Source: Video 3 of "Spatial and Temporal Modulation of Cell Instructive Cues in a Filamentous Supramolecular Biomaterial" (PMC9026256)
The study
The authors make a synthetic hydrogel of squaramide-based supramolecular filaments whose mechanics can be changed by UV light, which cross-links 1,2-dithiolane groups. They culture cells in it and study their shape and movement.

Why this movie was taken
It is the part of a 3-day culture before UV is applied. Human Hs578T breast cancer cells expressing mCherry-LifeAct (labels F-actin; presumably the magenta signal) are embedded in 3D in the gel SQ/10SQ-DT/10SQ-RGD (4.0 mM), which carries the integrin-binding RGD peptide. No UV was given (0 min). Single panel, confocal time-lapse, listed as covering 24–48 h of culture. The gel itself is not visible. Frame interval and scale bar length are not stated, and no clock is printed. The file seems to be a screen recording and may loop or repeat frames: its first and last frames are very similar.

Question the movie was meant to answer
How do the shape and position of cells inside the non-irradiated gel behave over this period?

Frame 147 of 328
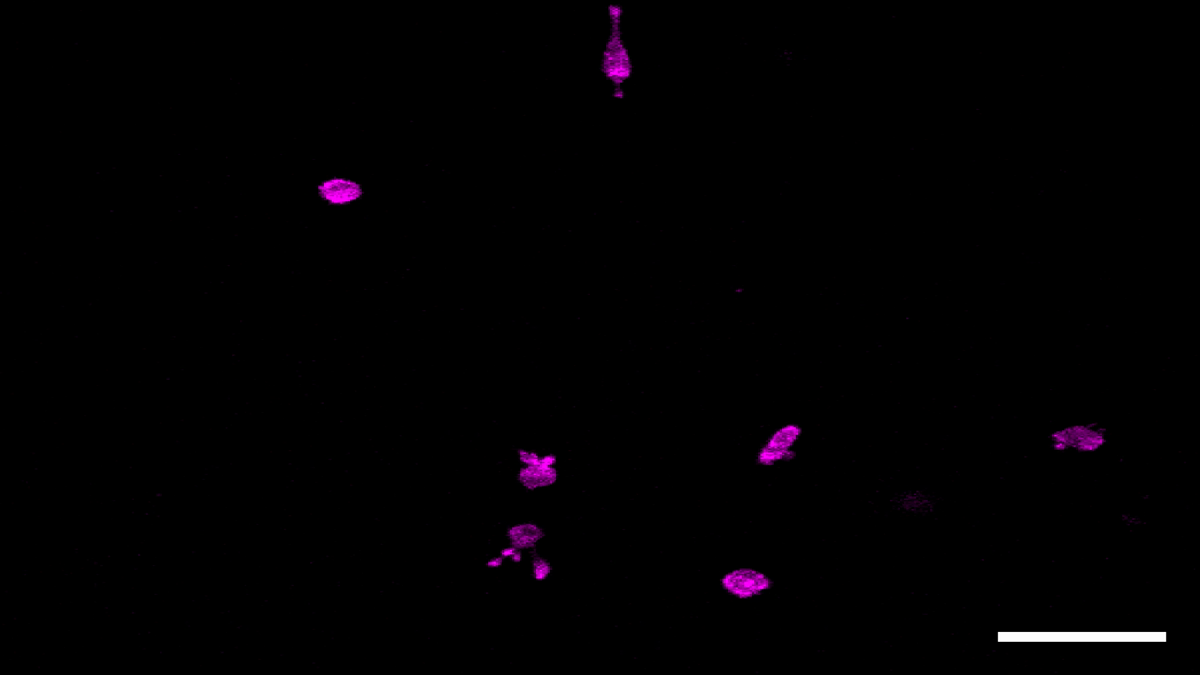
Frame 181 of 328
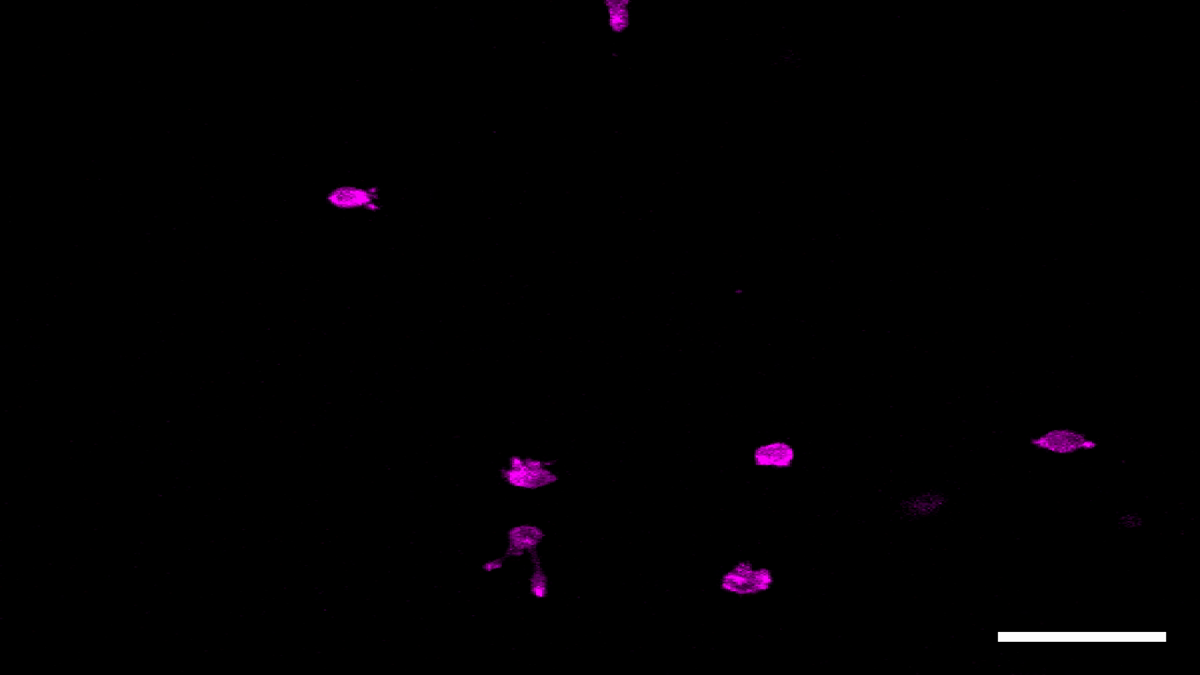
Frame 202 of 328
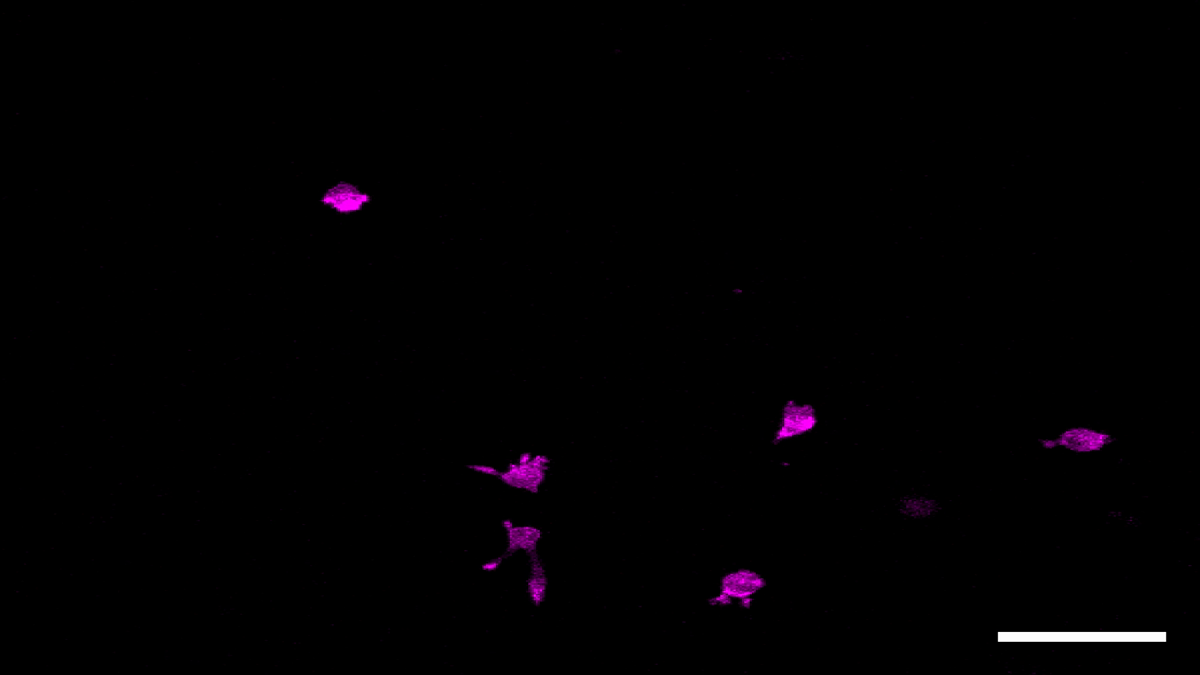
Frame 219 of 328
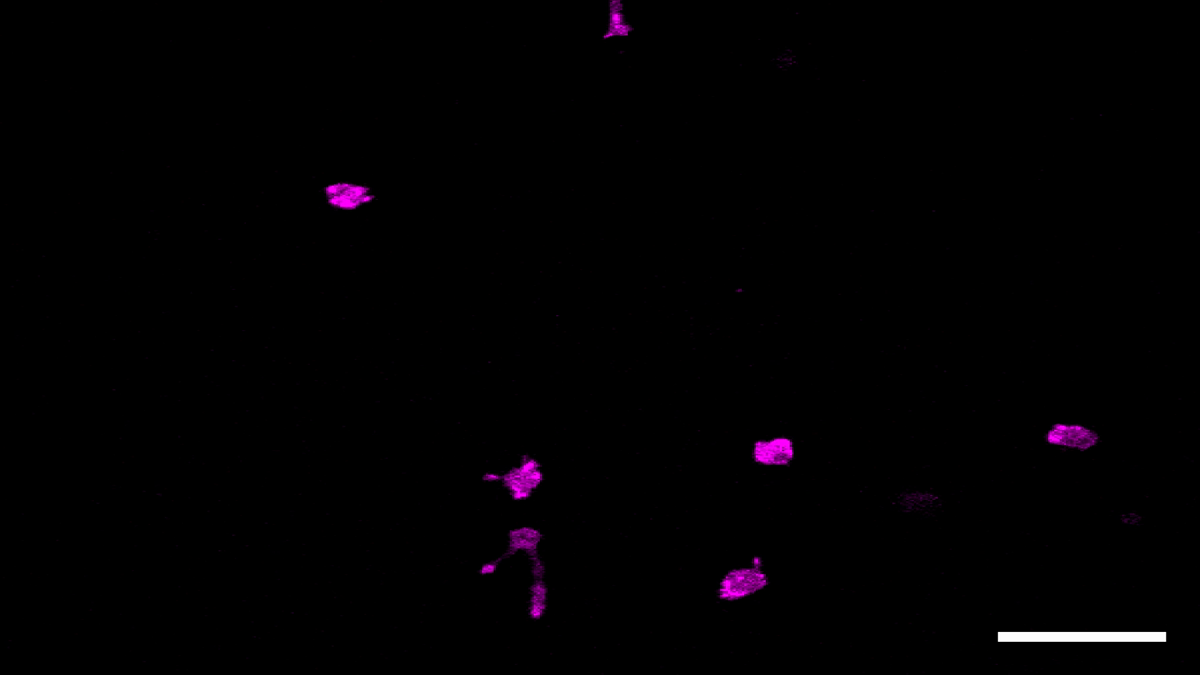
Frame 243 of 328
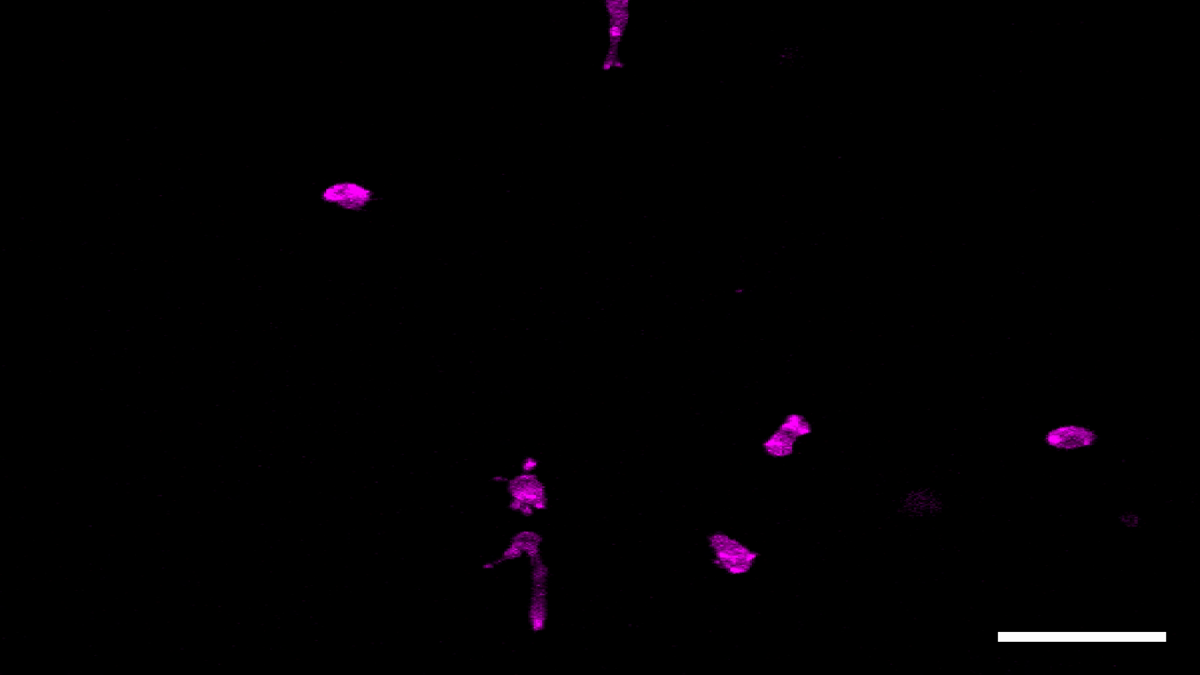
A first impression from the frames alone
A cell translocates by slowly filling an anchored leg until the leg holds nearly all its visible signal. The leg appears by about frame 131, keeps nearly one line, lengthens, and thickens from a thread with an actin-dense tip into a rod. Meanwhile the body shrinks to an arch and then a ragged remnant. The shorter opposing leg is still present at frame 274 and gone by about 281, after which little body remains. Other steps in this movie end with an abrupt rear retraction, so this is a different and much slower mode. It could reflect one strong front anchor with weak rear contraction, or a nucleus squeezing slowly through a narrow channel. The rod is much narrower than the original body and shows no clear nuclear bulge, so the nucleus must be strongly elongated, out of plane or still behind. The cause is inference.

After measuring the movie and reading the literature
Cancer cell moves by slowly filling one leg
In a soft gel, one breast cancer cell took about 14 hours to move most of its visible actin label into a single advancing leg, and in the follow-on movie that leg came away carrying a whole cell's signal, whereas two other cells made the same kind of step in one to two-and-a-half hours.

What is not tested comes first: there is no nuclear label, gel image, z-stack or inhibitor, so why the cell moves slowly, and when its nucleus moves, cannot be known from these files.

Breast cancer cells in this gel cannot digest it and must push it aside. One cell, the lower of a neighbouring pair, puts out a leg at frame 124 that keeps one line and advances about 92 um in 14 h (scale inferred after finding a 1.7-fold vertical squash; 5-min interval from the supplement). While the cell stands clear, its total LifeAct signal changes little (about 126-149k), but the leg's part grows from nothing to 81k by frame 262 as the body falls to 59k. By frame 322 the leg holds 134k, about 80-92% of the expected total; two bystanders brightened 19-35%, hence the range. Filling was uneven, flat for about 3.4 h from frame 142. The opposing leg retracts over frames 276-283.

Three details of the first reading need correcting: the tip is not fixed, the leg's width hardly changes (about 6-8 um), and the 'ragged remnant' is mostly the upper cell lying over the body in a maximum projection.

Video 4 continues the same cell after UV. The neck falls to background over frames 52-60; the rod carries 140-166k and the upper cell only about its own signal, within perhaps 20% given drifting bystanders. So the rod is very probably the whole cell, though a fragment without a nucleus cannot be strictly excluded. Its rear then draws in at about 8 um/h; UV may have slowed this.

Is it a different mode? A central cell in the same movie passes from 24% to 100% in about 1 h, total constant, with the last 30% in one 5-min snap. A Video 1 cell fills a branched leg in about 26 steps (interval uncertain, 2-5 h). So 3 of 3 cells that completed the step drain into a leg, and 1 of 3 does so slowly. In UV-stiffened gel one cell reached 45% and its body stayed. A graded delay in one cell explains this as well as a new mode.

The paper states protrusions then channels and shows emptied cavities, but plots cell centres and single-time shapes. The nearest study reports hours-long protrusions opening channels for migration in plastic gels; another shows nuclear confinement slowing entry. What remains new is one measured slow transfer curve, n = 1.

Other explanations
1. Body moved out of focus or beneath the upper cell while the leg filled independently. For: real overlap from about frame 283. Against: maximum projection over 160 um; reciprocal change and near-conserved total before overlap; no extra cell's signal in the upper blob once separated in Video 4. About 7%.
2. Rod is a fragment without a nucleus, the nucleus staying with the upper blob. For: no nuclear label, and LifeAct reports actin, not mass. Against: a whole cell's signal and motility for about 19 h after parting. About 8%.
3. UV given between the movies altered or slowed the rear's final withdrawal. For: parting and withdrawal occur after UV. Against: about 80-92% had passed before UV. About 30% as a contributor to the slow rear; it cannot explain the slow filling before UV.
4. Photometry or splicing. Bystanders +19-35%, saturation at most 5% of bright pixels, no splice; leg 0 to 134k. About 2%.
5. A distinct slow mode (front adhesion strong, rear contraction weak). For: the tempo contrast in a check. Against: n = 1, a graded process could give it, and the tip is not fixed. About 10%.

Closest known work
Nearest: PMC6175826 (passages opened). RFP-LifeAct MDA-MB-231 cells in high-plasticity gels extend protrusions lasting hours that open lasting channels, then migrate through them without proteases; the nucleus is discussed as the obstacle. Same: cell type class, label, plastic nanoporous gel, order of events. Differs: other gel and line; no body-to-leg signal curve in the passages read.
PMC11338266 (passages opened): breast cancer cells in hydrogel channels; protrusion crosses first, body follows, entry slows and often fails where the channel confines the nucleus (<12 um). Same: leg first, body slow. Differs: prebuilt channels, nucleus imaged.
PMC6863396 (passages opened): fast RhoA/caveolae rear retraction; loss leaves elongated cells with poor rear translocation. Relevant to the tempo contrast only.
PMC7480866, PMC6158345: seen in search results only, not opened.
LEFT AS NEW: one measured transfer curve of about 14 h beside a 1 h transfer in the same gel.

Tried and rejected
Splice or loop inside 131-326: none. Leg belongs to upper cell or is a fragment: disfavoured by Video 4 sums. Display stretch: found and corrected. Brightening: real, too small.
Failed measurements: the first central-cell run used a wrong box (zeros) and was redone; the upper-right-cell track in a check is invalid because the cell left the box; the central-cell track in a check was cut at y=500 and is replaced by a check.
Against the reading: the Video 1 cell filled its branched leg in about 26 steps (2.2 h if 5 min, but that file has only 117 distinct steps for a stated 0-24 h, so its real interval may be longer, nearer 12 min and 5 h; it also meets the frame edge from frame 246). Its tempo gap to the main cell may therefore be about threefold, not sevenfold. Video 4 bystander signals drift in both directions (168k to 129k; 113k to 155k), so the agreement of rod and whole-cell signal is good to perhaps 20%, not exact. A stationary satellite beside the upper cell (22-32k) was not traced.

